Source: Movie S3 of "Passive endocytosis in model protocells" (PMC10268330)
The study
The authors make giant unilamellar vesicles from oleic acid/oleate, with no living cells or proteins, as models of primitive cells. They test how the vesicles respond when their volume and membrane area are changed, using hyperosmotic salt (draws water out) and alkaline oleate micelles (add membrane), and compare this with simulations.

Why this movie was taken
It is one of six movies (S3–S8, shared caption) recording vesicles in real time under both stimuli together. Vesicles were loaded with 1 mM HPTS, a water-soluble, membrane-impermeable dye (green: the dye-filled interior; the membrane itself is not labelled), diluted tenfold in dye-free buffer and left to settle in a chamber. A 2 µl drop of 500 mM Na-bicine and 25 mM oleate micelles was pipetted into the 150 µl well. Single-panel epifluorescence; field stated as 111 × 111 µm unless otherwise indicated. The frame interval and the moment the stimulus arrives are not given; about half the frames are duplicates.

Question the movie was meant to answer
Do the vesicles change shape or internal appearance after the combined stimulus, and if so how and how fast?

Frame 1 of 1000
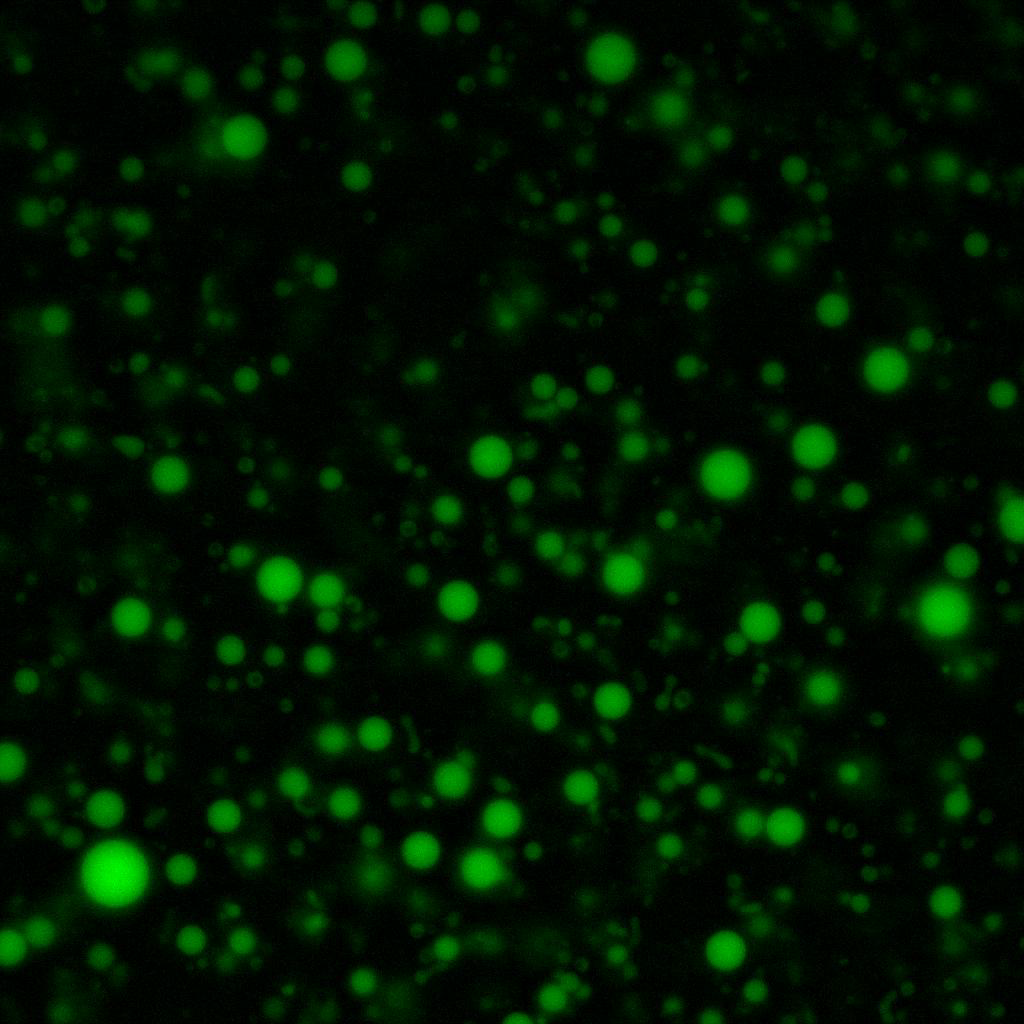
These are oleic acid/oleate vesicles, with no cells or proteins: each is a closed bilayer around a water core loaded with HPTS. Near the pKa of the bilayer, roughly half the fatty acids are protonated, and hydrogen bonding between acid and carboxylate holds the sheet together. Single-chain lipids flip between leaflets and exchange with solution quickly, so such membranes can grow within seconds to minutes when fed. Water crosses readily, while charged HPTS stays inside and so reports the lumen. The experiment pulls on two quantities at once: Na-bicine draws water out, reducing volume, while alkaline oleate micelles meet the lower-pH buffer and insert, adding area. Both leave excess membrane for the volume, which a sphere cannot accommodate, so the membrane must bend, fold inward or divide.

At present most vesicles are nearly full spheres, from below 1 to about 7 µm across, with smooth outlines and evenly filled lumens. Roughly one in ten of those in focus is elongated, including thin, sometimes curved tubules 4–5 µm long, and a few small ones are already rings. The preparation is therefore mixed, and some membranes already carry excess area. The dark surroundings show that the dye is retained and the outside diluted. Larger vesicles look brighter probably because epifluorescence sums a deeper lumen. A single frame cannot show whether the stimulus has arrived.

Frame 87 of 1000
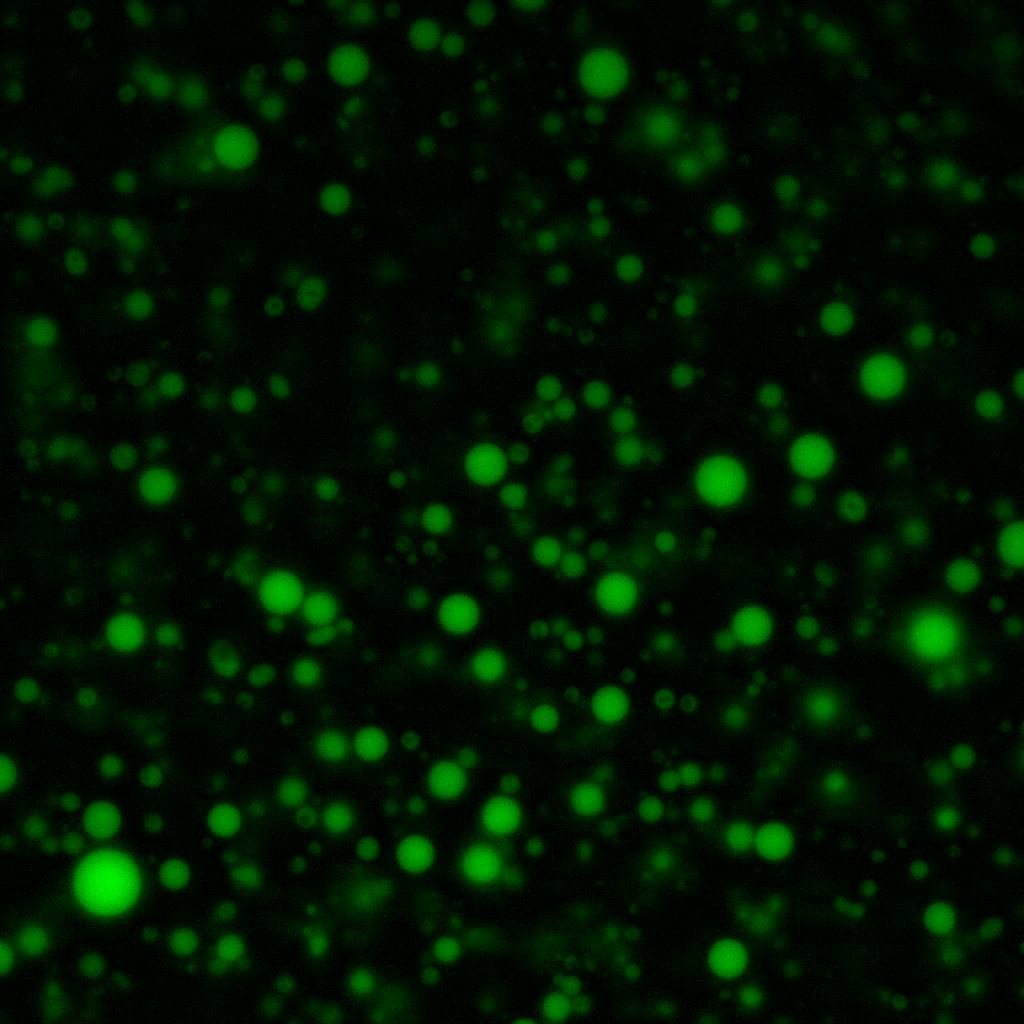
The vesicles are now changing from elongated to flattened and cupped shapes, so the stimulus has probably reached this field. Three tubules, 4–5 µm long and about 1.3 µm wide, shorten and widen between roughly frames 17 and 49 into round bodies about 2 µm across with dark centres. A rigid tubule that merely tumbled would not widen into a ring. Across the field, in-focus elongated vesicles fall from about 21 to 8.

Round vesicles 2–3 µm across also respond. The clearest, just beside two large spheres, puts out a tip, stretches to 3.9 by 2.4 µm near frame 65, and is a rounder body with a dark centre by frame 81. At least four others elongate, and one toward the opposite side also ends with a dark centre. The total HPTS signal of the clearest case is much the same before and after, so the dark centre is probably dye-free outside buffer in an inward fold rather than leakage. A prolate–oblate–stomatocyte–sphere series is known for decanoate vesicles after alkali injection [PMC9224789]. Large spheres stay round, perhaps because small vesicles have more membrane per volume; water loss and added membrane cannot be separated here.

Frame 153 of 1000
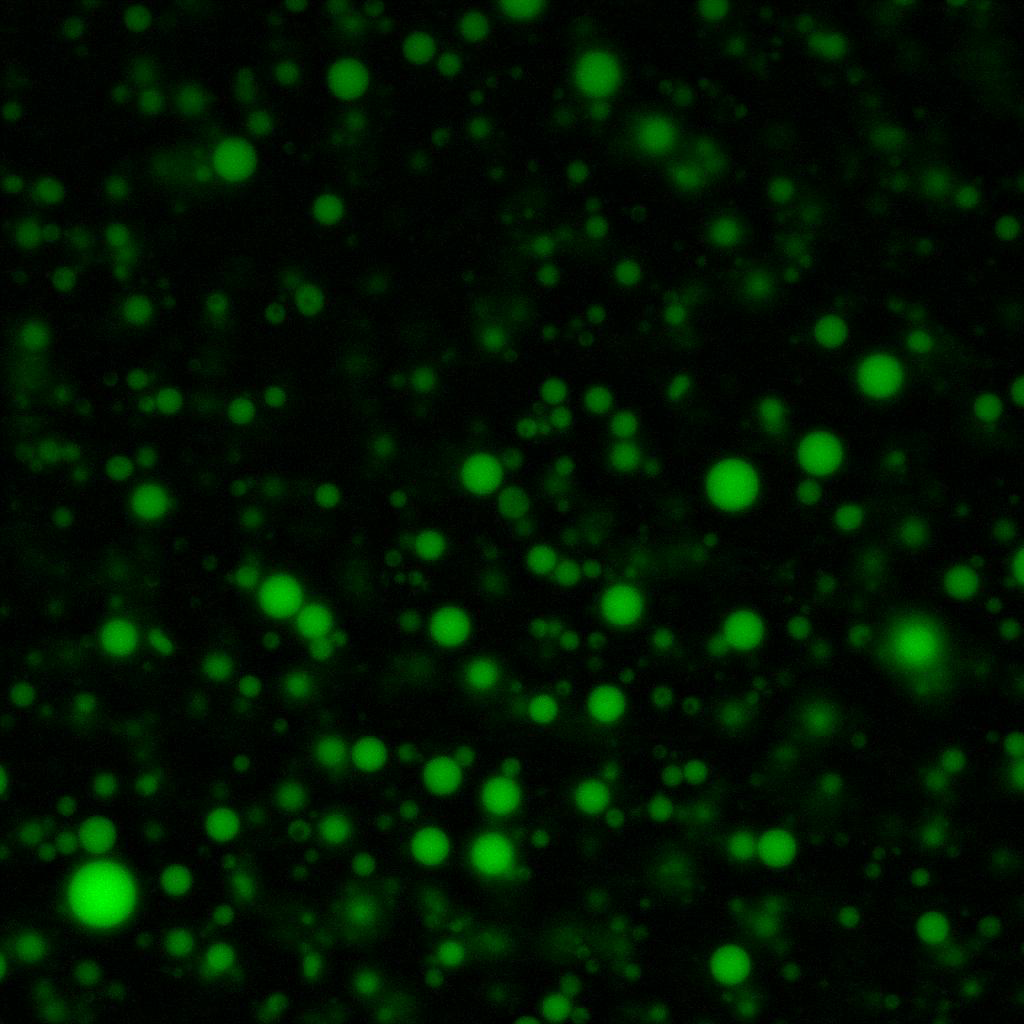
The shape change continues in vesicle after vesicle rather than fading into random flexing. Two round vesicles about 2.4 µm across, one next to a large sphere and one nearer the upper centre, put out a tip near frame 97 and lengthen to rods about 3.1–3.3 by 1.8 µm, still elongated at frame 145. The tip and the later, narrower round form suggest a real prolate stage more than a flat disc seen edge-on. A rod beneath the paired spheres goes the other way, becoming rounder by about frame 129.

The dark centres differ in fate. The vesicle beside two large spheres loses its dark centre by about frame 127 and looks evenly filled, so its pocket relaxed, turned away, left focus or became too small to see. The one toward the opposite side keeps a distinct dark centre throughout, in a nearly round body about 3 µm across. A curved tubule in the lower group, already rounded, now persists as a ring.

Tubules remain scarce. The largest vesicles stay bright spheres with no clear shrinkage, and none visibly divides or bursts.

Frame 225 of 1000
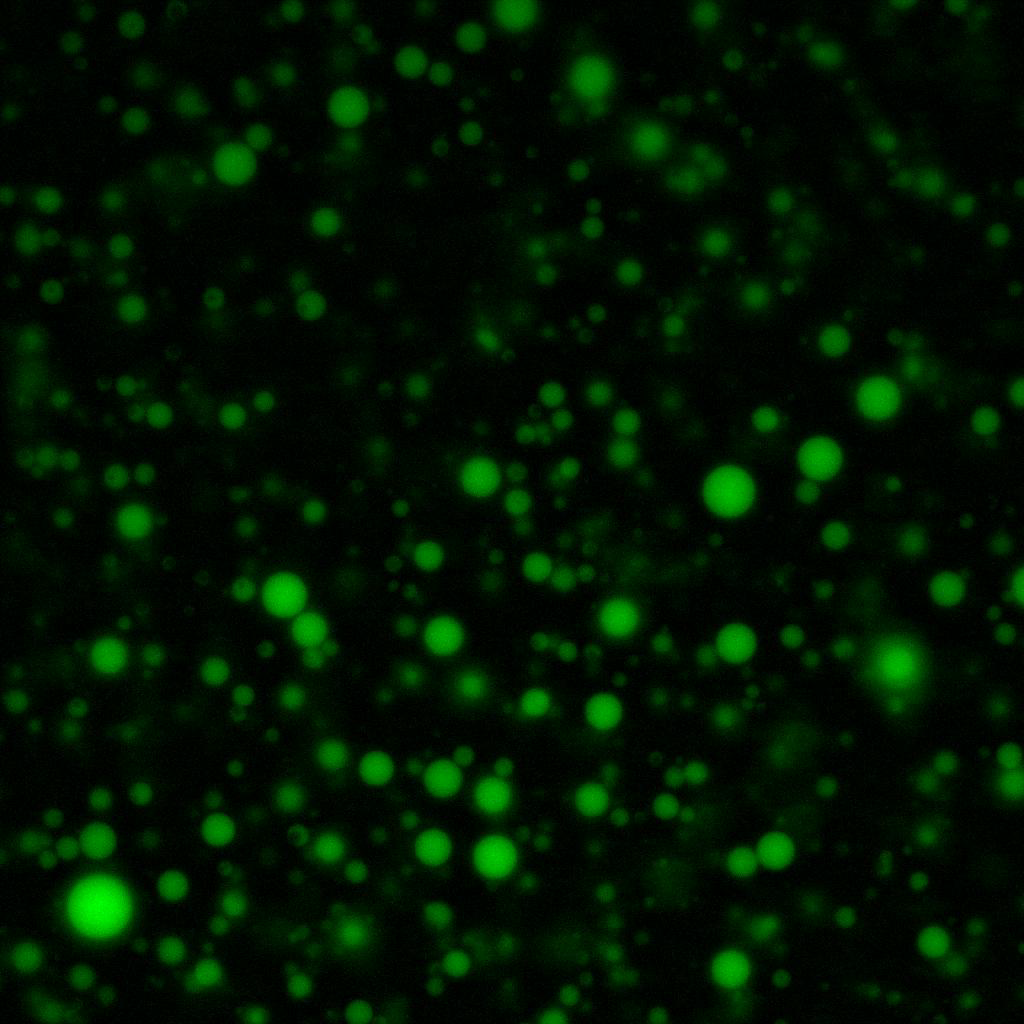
The elongated vesicles are now rounding up, and one more vesicle begins the same change. The rod nearer the upper centre shortens to a round outline by about frame 177, and the one next to a large sphere does so by about frame 209; both then soften in focus, so any inward fold would be hidden. Meanwhile a blurred round vesicle left of the top centre stretches from 2.3 µm to about 2.8–3.0 by 1.9 µm near frame 177 and remains rod-like.

The dark spot in the vesicle that has held one since about frame 85 moves off-centre while its outline stays round, about 3 µm across. An internal dye-free compartment shifting inside the lumen would do this, and so would an open cup turning; the membrane is unlabelled, so closure cannot be told. The ring in the lower group turns C-shaped, as expected of a cup seen from the side.

The largest spheres keep their diameters and HPTS signal. Many vesicles drift the same way by unequal amounts, so some are probably carried by weak flow.

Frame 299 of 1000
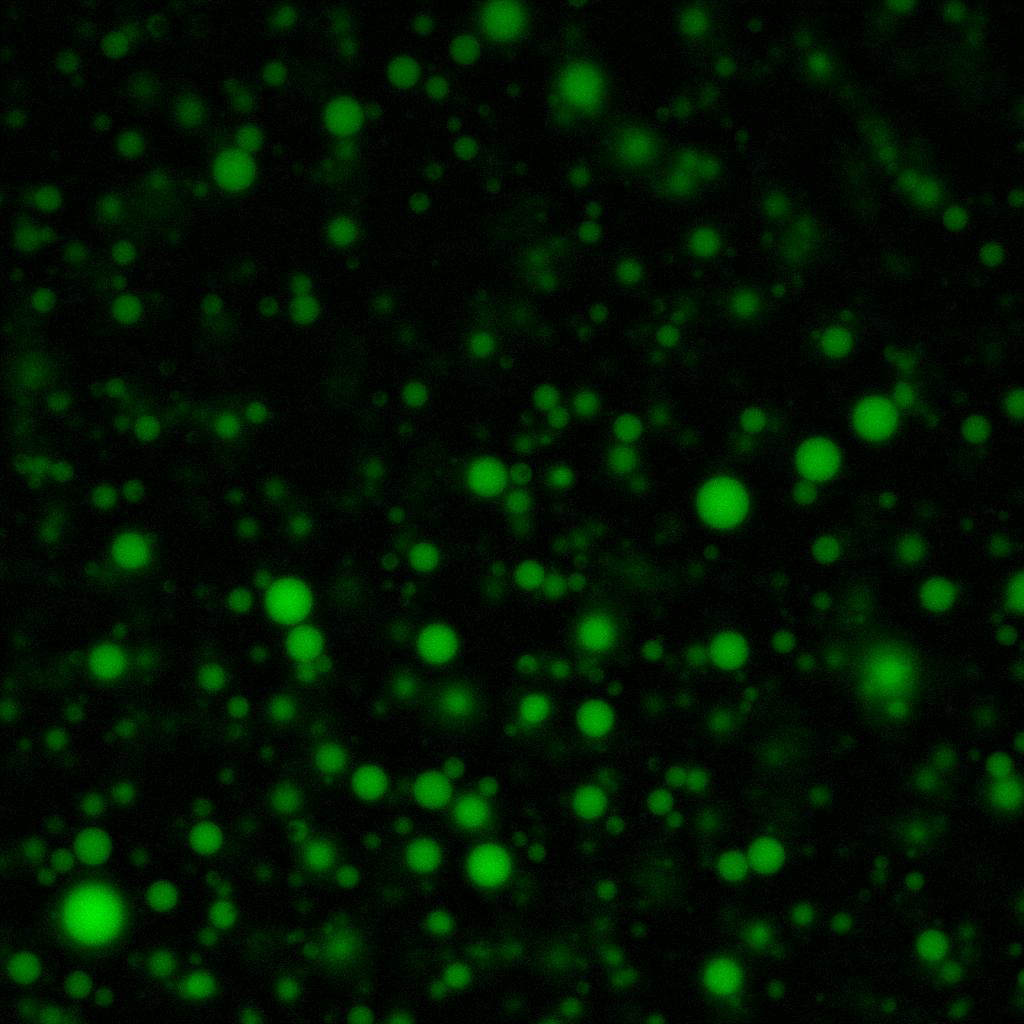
The rapid shape change seems to be ending: the last rod followed so far, left of the top centre, rounds to about 2.4 µm between frames 249 and 273, and no new round vesicle of this size is clearly seen stretching. What remains is a population of mostly round vesicles, a small share of which, about one in twenty of those in focus, have dark interiors. A flattened or cupped membrane may have closed around outside buffer in some of them, although the shape of the neck is not resolved.

Two cases keep their dark interiors. The former curved tubule near the lower group alternates between C and ring as it turns, which suits a stomatocyte holding outside buffer. The vesicle whose dark centre formed earlier keeps a fainter spot lying to one side. Another, beside a large central sphere, now looks ring-like.

The large spheres show no measurable shrinkage, and none divides. Neighbours drift unequally: one sphere moves away from its companion and blurs, so they were not firmly adhered.

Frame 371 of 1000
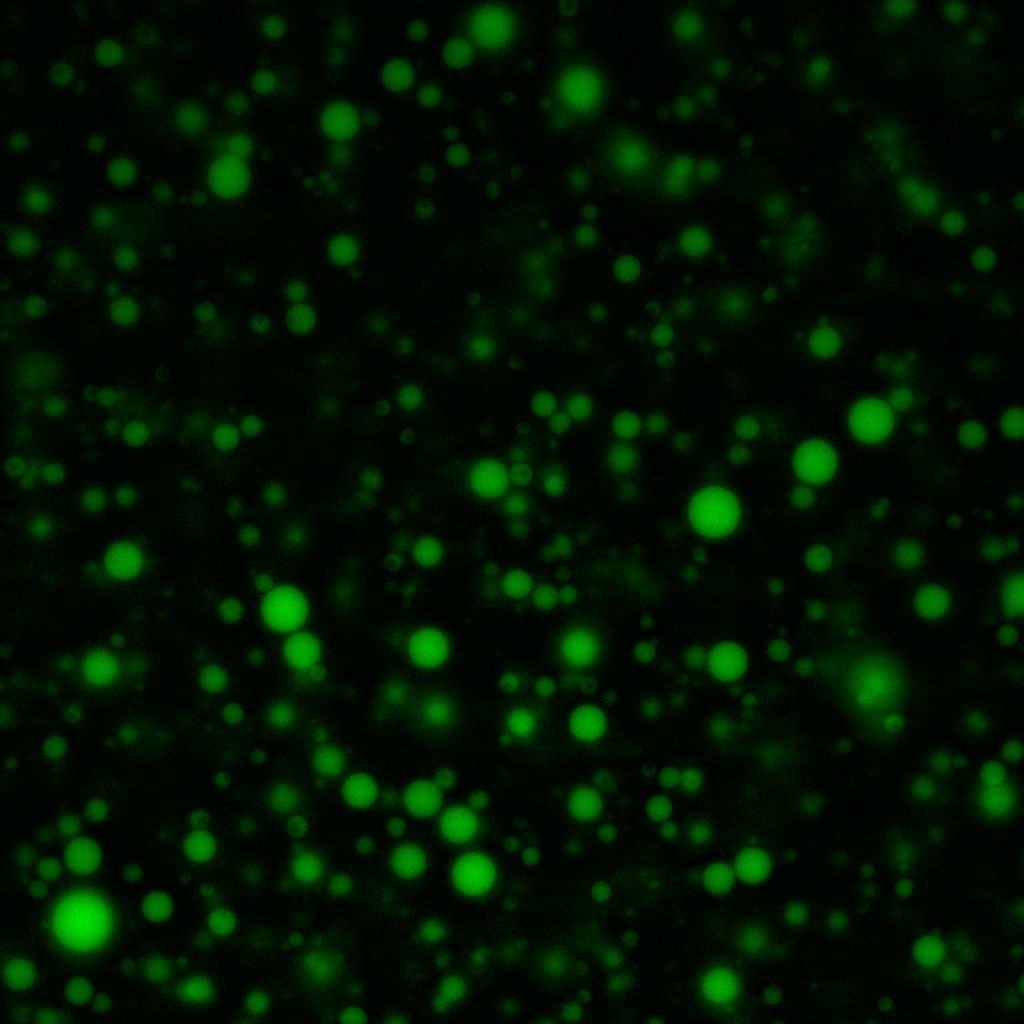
The small vesicles hold the shapes reached earlier, and the large ones still show no response. Dark-centred vesicles remain a small minority, about 11 of 195 round in-focus vesicles at the start of the interval and 6 of 215 at its end, so there is no new shift toward cups.

The ring-like vesicle beside the large central sphere keeps its dark centre through the interval, as does the small cup near the lower group of spheres. Such persistence fits stomatocytes holding dye-free buffer in a pocket better than passing dimples, although whether the pockets have closed cannot be told. Near the upper left, a small vesicle that looked filled now has a dark interior, which could be a new fold or an existing pocket turning into view. Other thin rings stand out below the central spheres, but vertical drift is a real alternative: one sphere in the lower group sharpens while another vesicle blurs.

The large spheres keep their diameters, HPTS signal and smooth outlines, and none divides. Unequal drift continues, bringing some neighbours closer without visible fusion.

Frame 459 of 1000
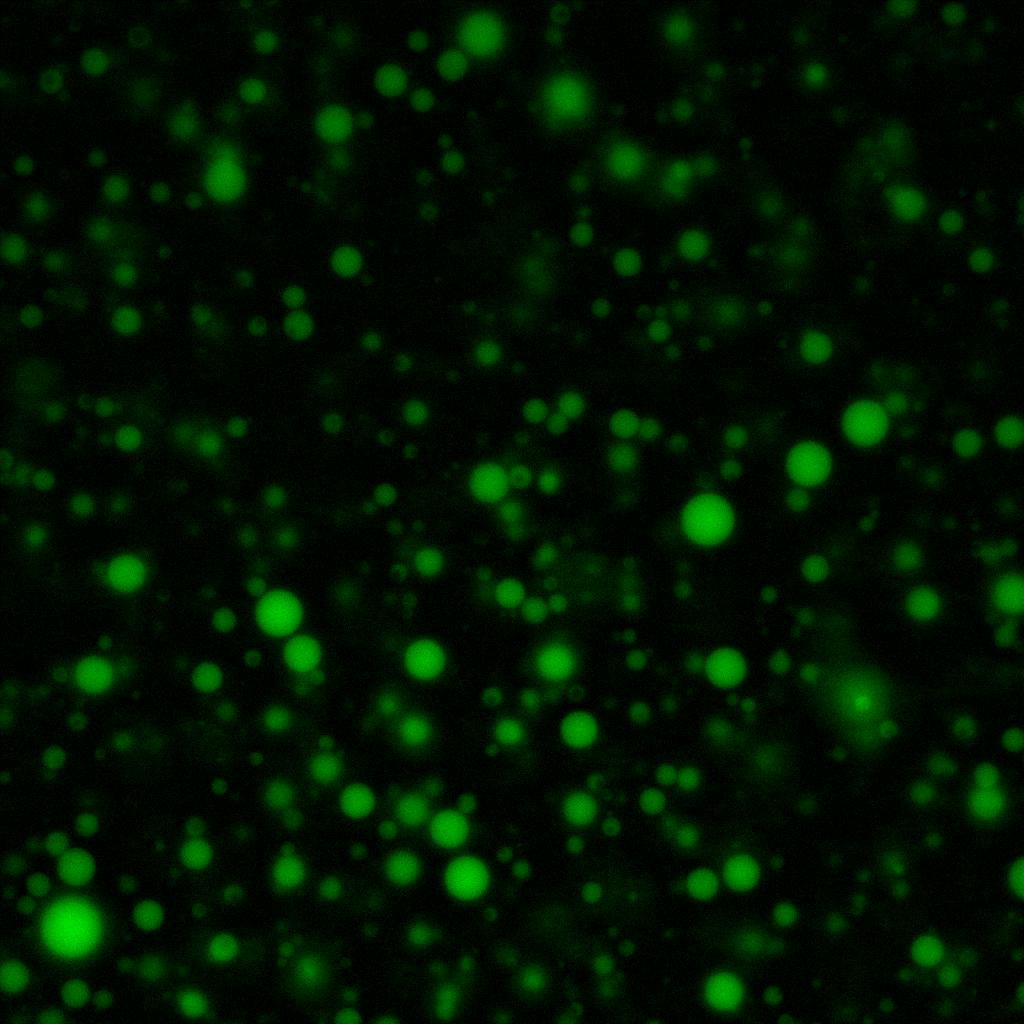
The small deflated vesicles keep, and in places gain, a cupped form, but the shift toward cups does not clearly spread through the population. The ring-like vesicle beside the large central sphere still holds its dark centre, now slightly open to one side at times, which suits a stomatocyte whose pocket turns relative to the view. In the cluster below the central spheres, one vesicle goes from nearly filled to dark-centred about midway and stays so, while a neighbouring thin HPTS ring persists. Inward bending from excess membrane, or a cup rotating, would explain the change. The cup near the lower group blurs, so its fate cannot be followed.

The large spheres keep their diameters and smooth, filled outlines, so neither stimulus has produced a visible response in them. Several spheres in the lower group soften through vertical drift, not detectable dye loss. Near one side, a sphere and its blurred companion now overlap in projection; this does not demonstrate fusion.

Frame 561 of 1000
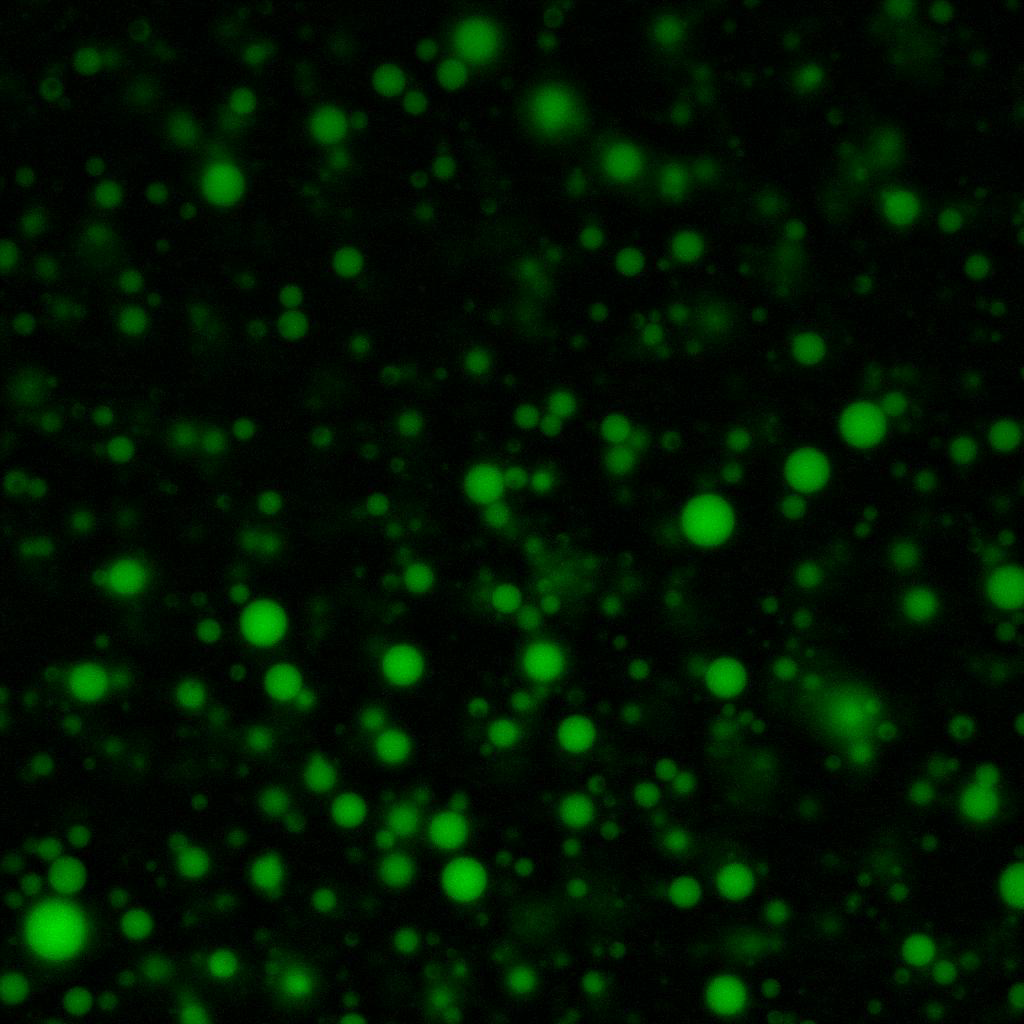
The large vesicles still show no response, and the cupped state of the small ones again proves reversible. The ring-like vesicle beside the large central sphere now appears as a nearly evenly filled HPTS disc, which weakens my earlier reading of it as a stable stomatocyte. An open pocket may have relaxed, turned out of view or left focus; a sealed pocket facing away is less likely but not excluded. Elsewhere a small vesicle near the far edge gains dark patches, while thin rings in the opposite corner persist, so gains and losses roughly balance.

Two vesicles among the lower spheres now look pear-shaped, but each had a small neighbour that drifted into overlap with it. This resembles budding without being evidence for division; contact or fusion cannot be judged. Meanwhile two touching spheres gradually separate, with diameters and HPTS signal unchanged, so they were not firmly adhered. The taut spheres evidently have not gained enough membrane, or lost enough water, to bend visibly.

